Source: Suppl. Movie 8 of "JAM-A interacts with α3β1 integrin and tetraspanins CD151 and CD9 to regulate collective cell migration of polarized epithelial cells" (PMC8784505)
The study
The authors deplete JAM-A, a cell-cell adhesion receptor, in MDCKII dog kidney epithelial cells and test what it does when cells migrate alone or as a connected sheet.

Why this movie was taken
It follows one cell embedded in a sheet of JAM-A knockdown cells (doxycycline-induced shRNA); a matching movie shows cells without induction. Cells labelled with LifeAct-mCherry (red) or LifeAct-EGFP (green), both F-actin markers, were mixed 1:5 and grown to confluency on collagen-I. A silicone stamp was removed to open a cell-free area, and filming began 6 h later. Left: original confocal video. Right: binary video in which white is the segmented LifeAct-mCherry cell, used to measure outline change, velocity and directionality. Z-stacks every 3 min, stated total 10 h. No clock or scale bar is visible. The movie number is inferred from file order and layout.

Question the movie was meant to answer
How does a single JAM-A-depleted cell inside a sheet change its outline and position over time, compared with a control cell?

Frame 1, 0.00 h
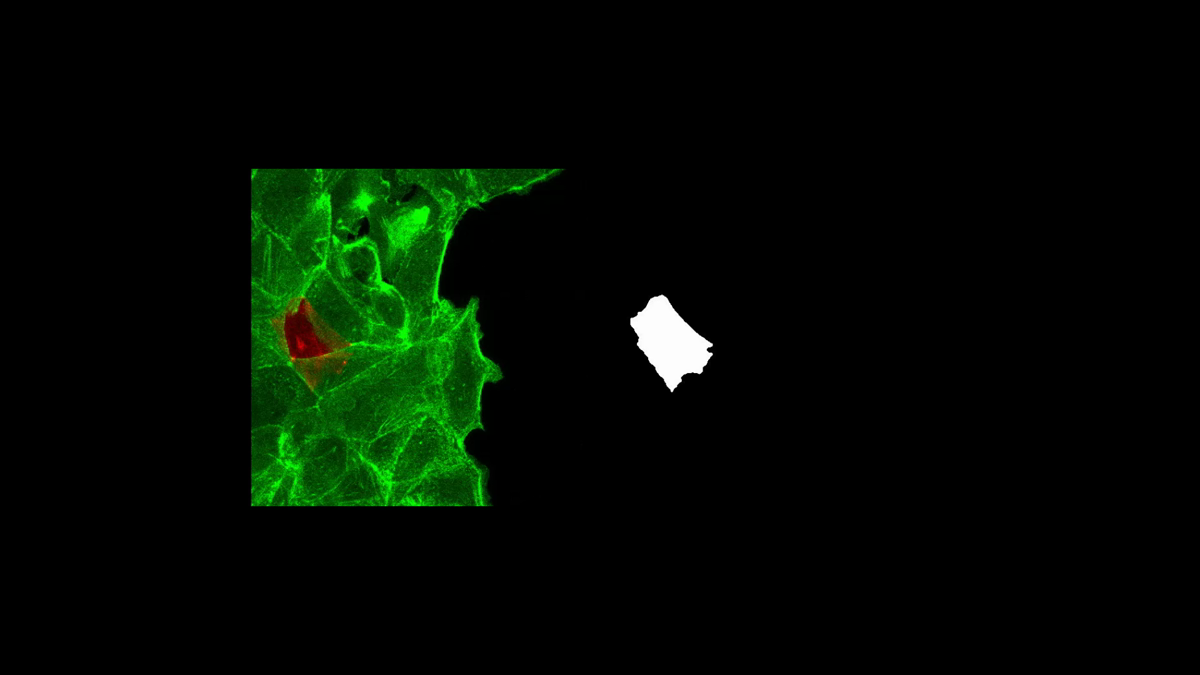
An MDCKII kidney epithelial sheet is spreading into open collagen, 6 h after the stamp barrier was removed. In such sheets, cells pull on collagen through integrins and push out actin-driven lamellipodia, while cadherin-based junctions coupled to actomyosin transmit force between neighbours, so that even cells behind the front can crawl in a coordinated direction. JAM-A is a junctional receptor that signals through PDZ scaffolds to polarity proteins and small GTPases. The experiment asks whether losing it changes how an embedded cell protrudes and travels; LifeAct reports F-actin, so the knockdown itself cannot be seen here.

The sheet is already in a migrating state. Its front alternates between smooth, concave stretches lined by dense actin, probably contractile cables, and ruffled, protruding lobes, and many cells behind it carry stress fibres and actin-rich borders. The LifeAct-mCherry cell sits a few cells back, surrounded by LifeAct-EGFP neighbours. Its compact body is flanked by faint skirts where both markers overlap, one reaching toward the free edge. These are probably cryptic lamellipodia sliding beneath neighbours, although the projected z-stack could also blend cells lying above one another. The mask includes these skirts, so its jagged outline will register their extension and retraction as well as movement of the body.

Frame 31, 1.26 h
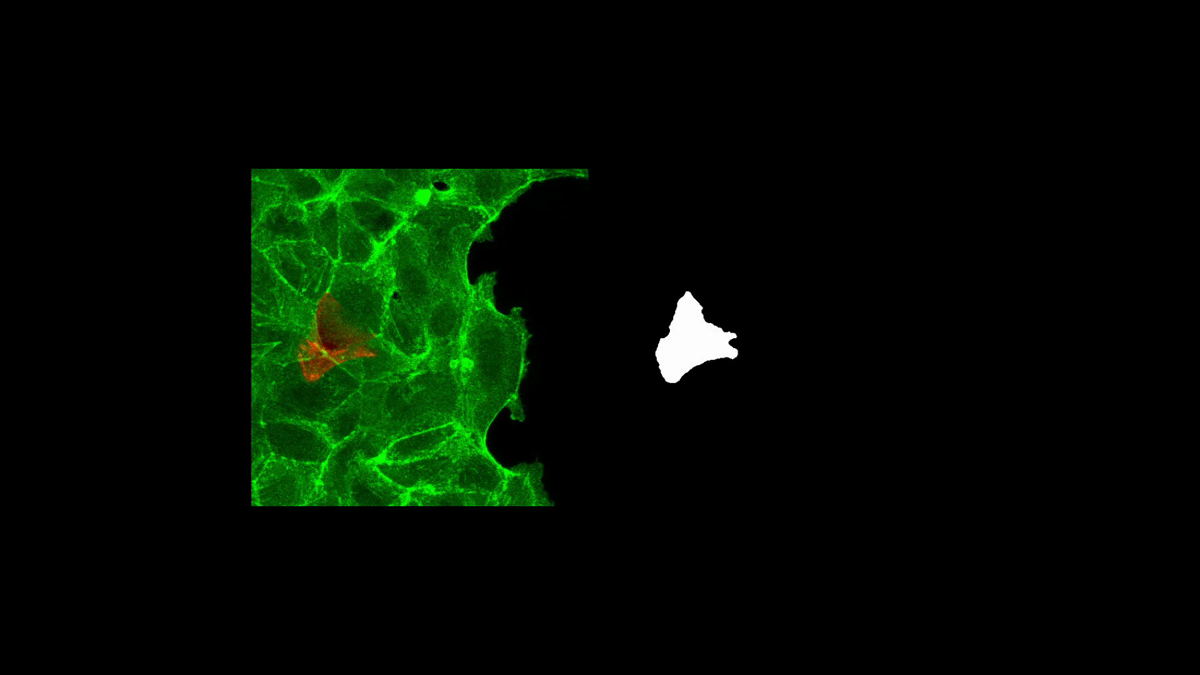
The mCherry cell travels with the sheet by protruding first and bringing up its rear later. In the first 25 minutes it extends a narrow process toward the free edge, along and beneath the border between two neighbours, while its rear barely moves. The tip then holds and draws back slightly as the rear comes forward, so the mask changes from a blocky shape to a three-pointed one and its centre shifts toward the gap. Probably Rac- and Arp2/3-driven actin extends the process, and actomyosin contraction pulls in the rear, though neighbours could also be pulling the cell along.

The dense, mCherry-only body shrinks and more of the cell overlaps with LifeAct-EGFP, so neighbours probably now cover much of it, supporting the cryptic-lamellipodium reading. The sheet front advances a similar distance, its main lobe stalling after about 0.8 h while the actin-lined concave stretch beside it keeps moving, and gaps between cells largely close. Whether JAM-A loss shaped this requires the uninduced movie.

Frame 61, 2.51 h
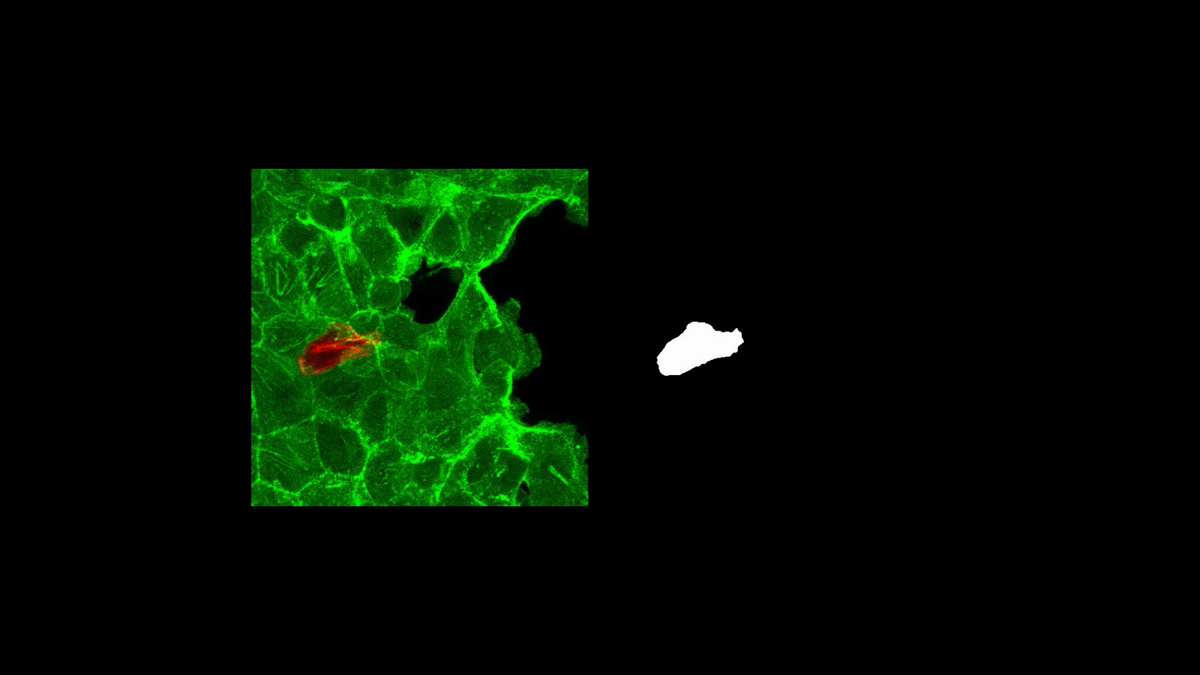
The mCherry cell reshapes more than it travels, and the sheet begins to pass it: it withdraws the side arm pointing along the sheet and becomes elongated toward the free edge, while its rear hardly moves, its tip gains little ground and surrounding EGFP cells advance by nearly half a cell width. From about 1.6 to 1.8 h, LifeAct-mCherry bundles run lengthwise and converge on a bright contact with EGFP neighbours, probably contractile stress fibres anchored there under tension. The dense body regains mCherry-only area, so neighbours apparently no longer cover much of it.

Local cohesion fails beside a rounding neighbour. The EGFP cell at the mCherry cell's forward flank becomes smooth and domed by about 1.76 h; small gaps crossed by thin strands open around its far side at that time and merge into a hole by 2.1 h. Rounding is therefore the most likely trigger, although the bundles formed slightly earlier and may have added pull. By 2.5 h compact, ruffling profiles occupy its place and partly refill the hole, consistent with mitosis and respreading. In other work, rounding mitotic cells exert force on their surroundings (PMC7423972). Weaker adhesion after JAM-A loss is possible but needs the control.

At the front, the broad lobe retracts by 1.5 h, an oval cell bulges out, and two rounded bodies replace it at 1.97 h before ruffled spreading resumes. This sequence strongly suggests division, though chromosomes are unlabelled.

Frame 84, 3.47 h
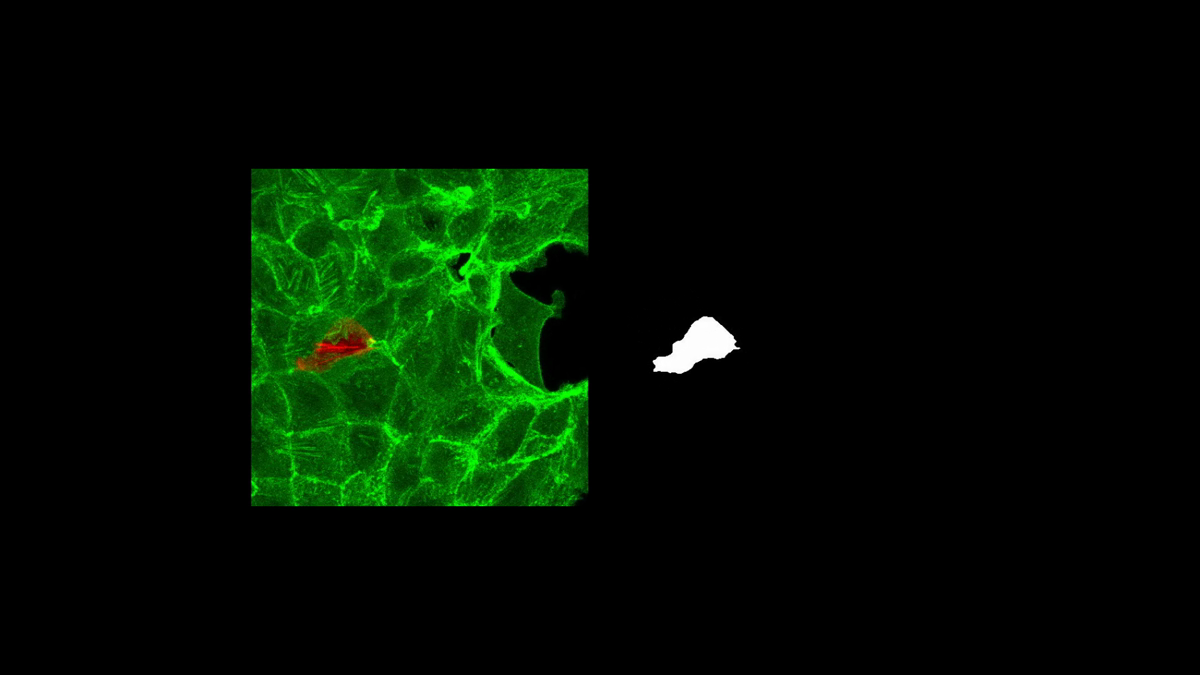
The mCherry cell makes almost no net headway; it stretches rather than migrates while its neighbours slide past it by about a quarter of a cell width. Its tip stays at the bright contact with its EGFP neighbours. Between about 3.0 and 3.2 h its rear pushes out, away from the gap, as a ragged tail. Because the tail's end moves backward while the neighbours move forward, it looks like an active rearward protrusion rather than only a rear left behind; it then draws in slightly by 3.47 h. Its forward half fans out sideways. Its stress fibres condense towards one thick bundle ending at the contact, consistent with sustained tension across a cell held at both ends.

Near the front, a leader cell separates from its follower, opening a slit from about 2.6 h that widens until about 3.1 h beside a dense actin border on the follower. The leader then forms an actin-rich patch facing the slit, bridges it by about 3.3 h and nearly fills it by 3.47 h. Backward crawling therefore seals much of this gap, while the leader's free edge loses most ruffles and becomes smooth and concave, suggesting that protrusion was redirected. The older hole ahead of the mCherry cell shrinks more gradually, so cohesion failures here are repairable.

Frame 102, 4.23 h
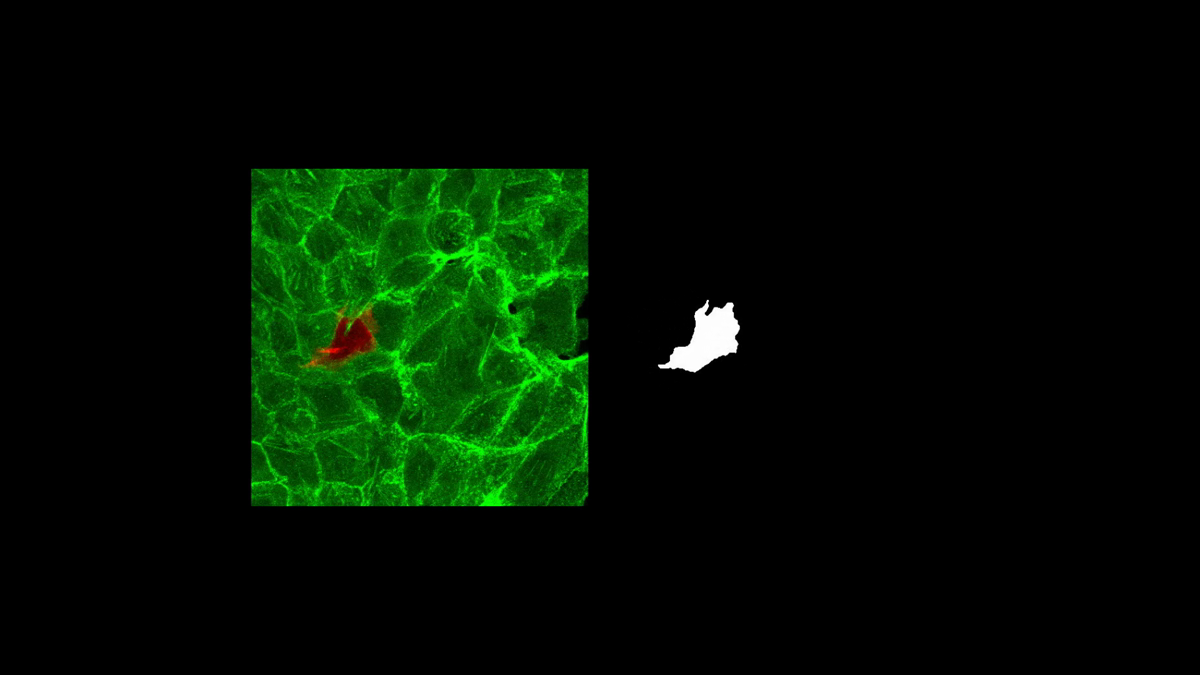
The mCherry cell turns its protrusion sideways, along the sheet, while its rear and forward tip stay in place. The bright EGFP contact at its tip fades from about 3.5 h and is largely gone by 3.85 h, although the cell stays stretched along its thick bundle. The bundle then shortens, and from 3.97 h its flank grows two prongs around an EGFP wedge where a neighbour border meets it, while its tail thins but holds. Loss of the tip anchorage therefore precedes the new front and may have freed actin for it, though neighbours may have pulled the flank outward. The prongs overlap EGFP, consistent with sliding beneath neighbours.

The leader's backward seal was only temporary: the slit reopens by 3.72 h and widens through 3.97 h as the leader ruffles at its concave free edge and spreads a broad lamella. It then shrinks to a small hole, with actin ruffles beside it at 4.23 h. Forward protrusion thus seems to strain the follower contact before it is repaired. The older hole collapses to a thin slit beneath dense actin.

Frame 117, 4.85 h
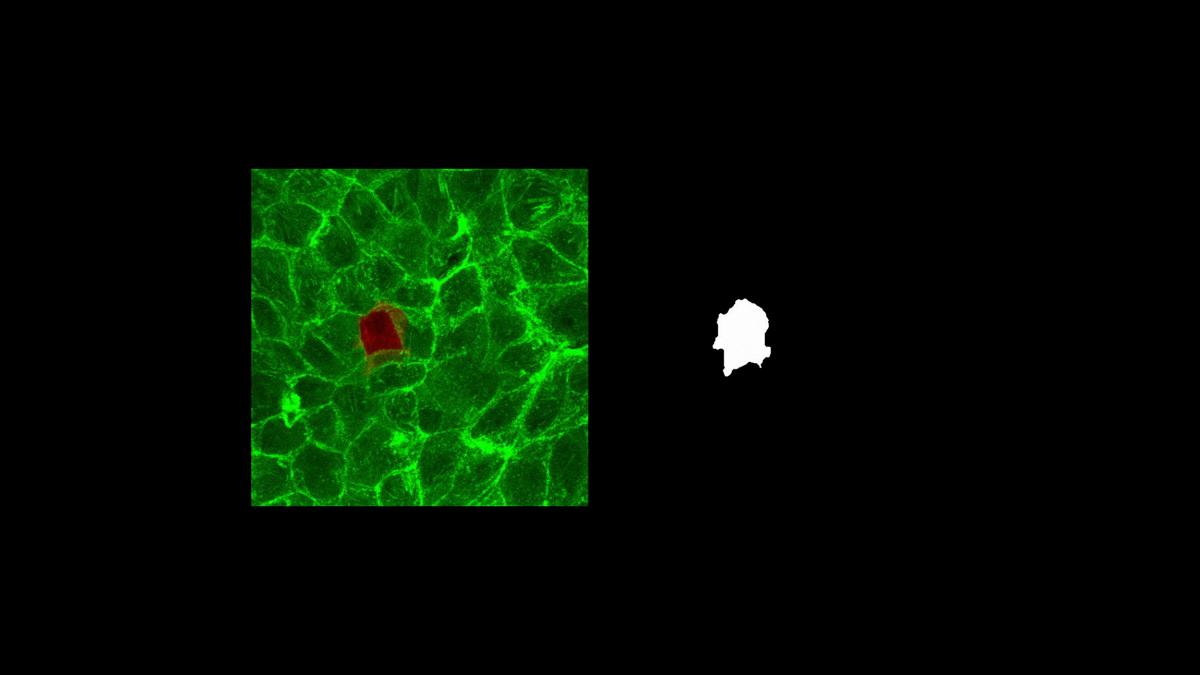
The mCherry cell completes a crawling cycle and finally gains on its neighbours, advancing about twice as far as they do. Its rear comes in by two recoils. The thin end of the tail snaps in first, between 4.23 and 4.27 h, just as a flank prong starts to turn forward. That prong spreads by 4.39 h into a lobe overlapping EGFP neighbours, while the rear pauses. By 4.52 h the notch beside it fills, leaving a broad lamella, and between about 4.48 and 4.64 h the remaining tail, with its bright bundle, pulls in. Quick steps between pauses fit rear attachments giving way under actomyosin tension. Because the first release comes before the lobe has spread, front grip cannot be the only trigger; releasing the rear may itself have helped the front surge. The cell then becomes compact, its mCherry-only body squared off by neighbour borders, while overlapping skirts persist and new short prongs appear on the opposite flank by 4.85 h. Polarity is thus largely reset.

The sheet's free edge leaves the field by about 4.5 h. The leader–follower slit reopens briefly at 4.52 h and closes by 4.77 h. The rounded cell near the older hole shrinks into a dark, actin-bordered patch by 4.64 h; extrusion or collapse is possible, but unproven.

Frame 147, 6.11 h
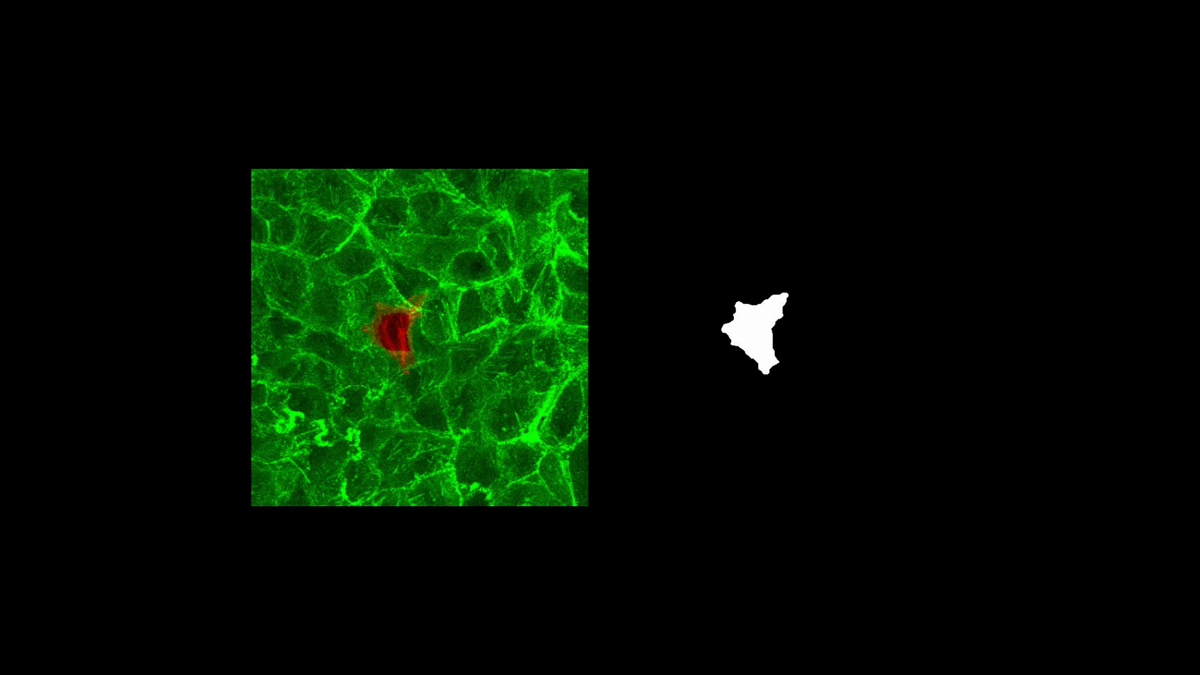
The mCherry cell replaces its trailing prongs with a new protrusion, but its body advances only a fraction of its width. Until 5.27 h two rear prongs persist around an arc-shaped neighbour border; one withdraws by 5.48 h. LifeAct bundles then align along its flank facing the former hole, probably contractile stress fibres, as that flank straightens and later turns concave. Between 5.90 and 6.11 h, a process grows rapidly from one end of this flank. It overlaps EGFP where a neighbour border meets the cell, consistent with a cryptic lamellipodium exploiting that contact, though neighbour pulling is possible. Contractile sides may confine protrusion to such corners.

Among neighbours, a small gap at a cell vertex near the dark patch closes by 5.27 h. Bright actin foci there and at another vertex develop radiating fibres, suggesting tension is concentrated at these vertices. The dark patch persists and widens into a cell-sized, actin-bordered profile, making the earlier suggestion of extrusion or collapse less likely.

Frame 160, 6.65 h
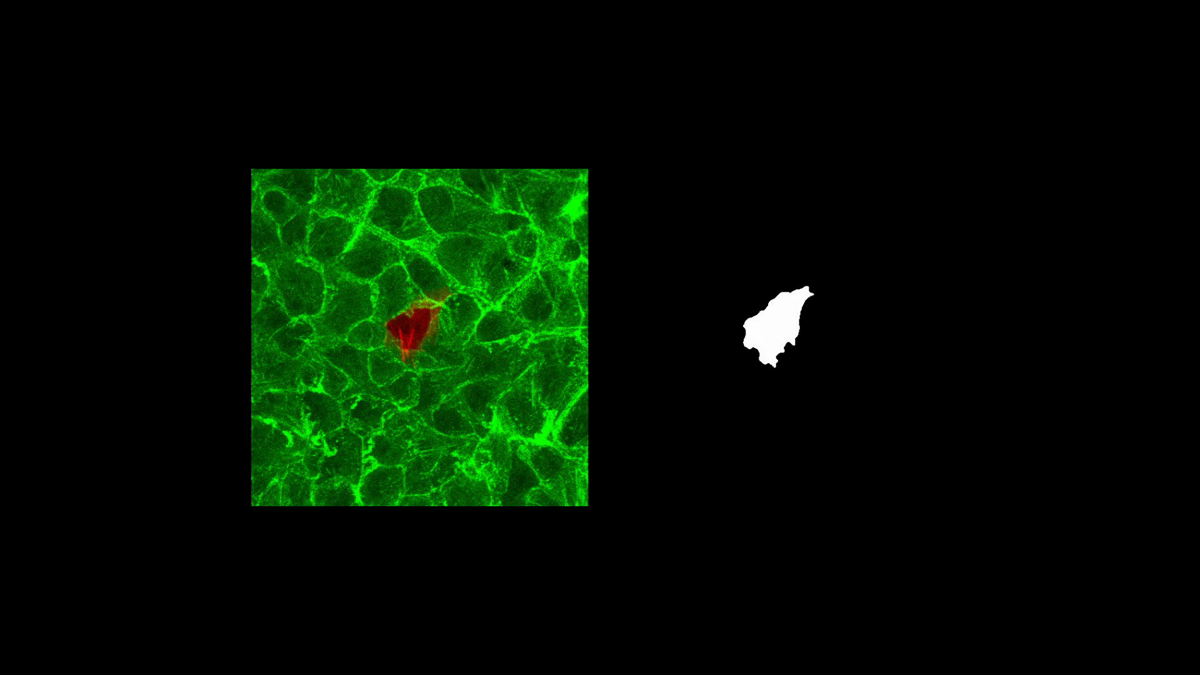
The mCherry cell repolarizes around its new corner protrusion as it shifts toward the gap by about a third of its width in roughly half an hour. Nearby EGFP cells shift almost as far, so carriage by the sheet accounts for most of this travel and the cell's own gain is mainly in its leading edge. The process first broadens, and by 6.28 h the concave flank beside it fills with a lamella overlapping EGFP. That flank had seemed held by contractile fibres, so it did not confine protrusion to the corner for long. The trailing prong draws in between 6.19 and 6.28 h, and the last rear shoulder flattens by 6.49 h, so the rear follows within minutes rather than staying stuck as before. This is consistent with rear adhesions releasing under actomyosin tension.

From 6.36 h the tip narrows along a neighbour border, sends out a thin thread at 6.57 h and partly withdraws it by 6.65 h. Meanwhile, LifeAct bundles form a V converging on a lateral corner that barely advances, probably a persistent anchorage. Among neighbours, the large actin bundle near one tense vertex shortens after 6.57 h, suggesting local relaxation or remodelling.

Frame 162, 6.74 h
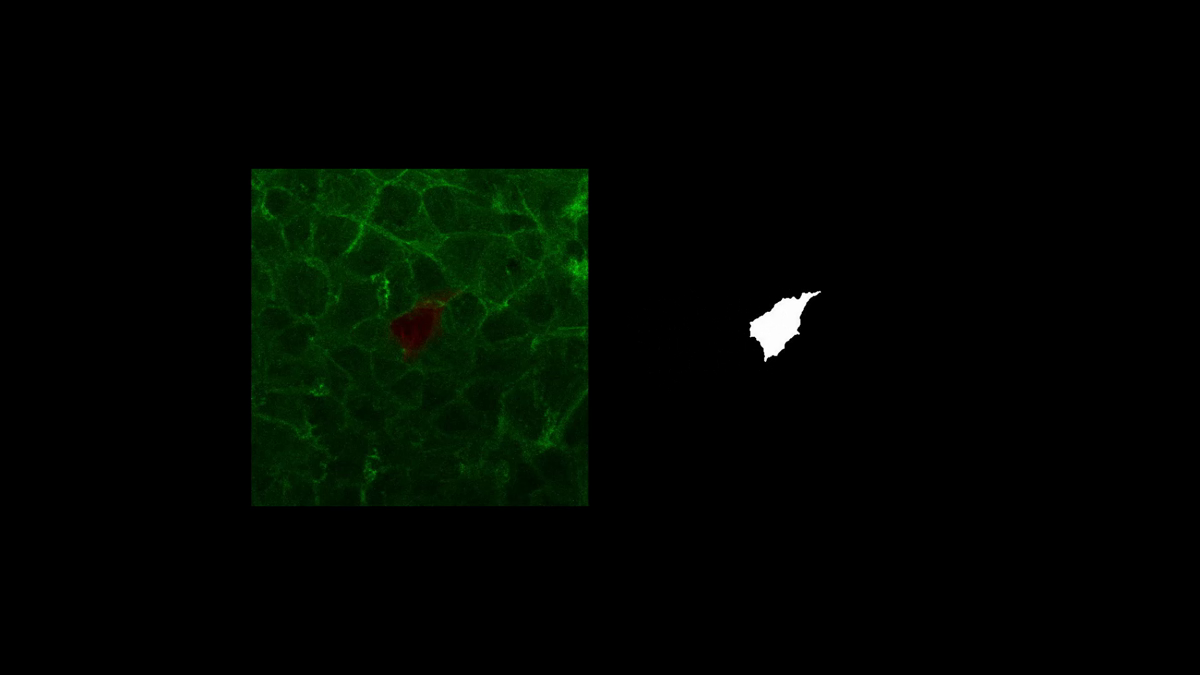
The mCherry cell re-extends its leading tip while its body gains no clear ground on its neighbours. The thread that had partly withdrawn by 6.65 h reaches out again along the same neighbour border, so the tip probably probes by repeated actin-driven extension and retraction. The body and the surrounding EGFP cells shift together by a similar small amount, which fits carriage by the sheet, or a field shift, better than independent crawling.

Both LifeAct signals dim together within minutes across all cells, which points to a change in focus or illumination rather than F-actin disassembly. The V of stress fibres is fainter but still there, so its anchorage probably persists. Bright patches newly visible on some neighbour borders may lie at another height. The mask narrows at the rear and flanks, but its threshold may simply miss the dimmed skirts, so this is weak evidence for retraction; the longer tip, seen despite the dimming, is more trustworthy.

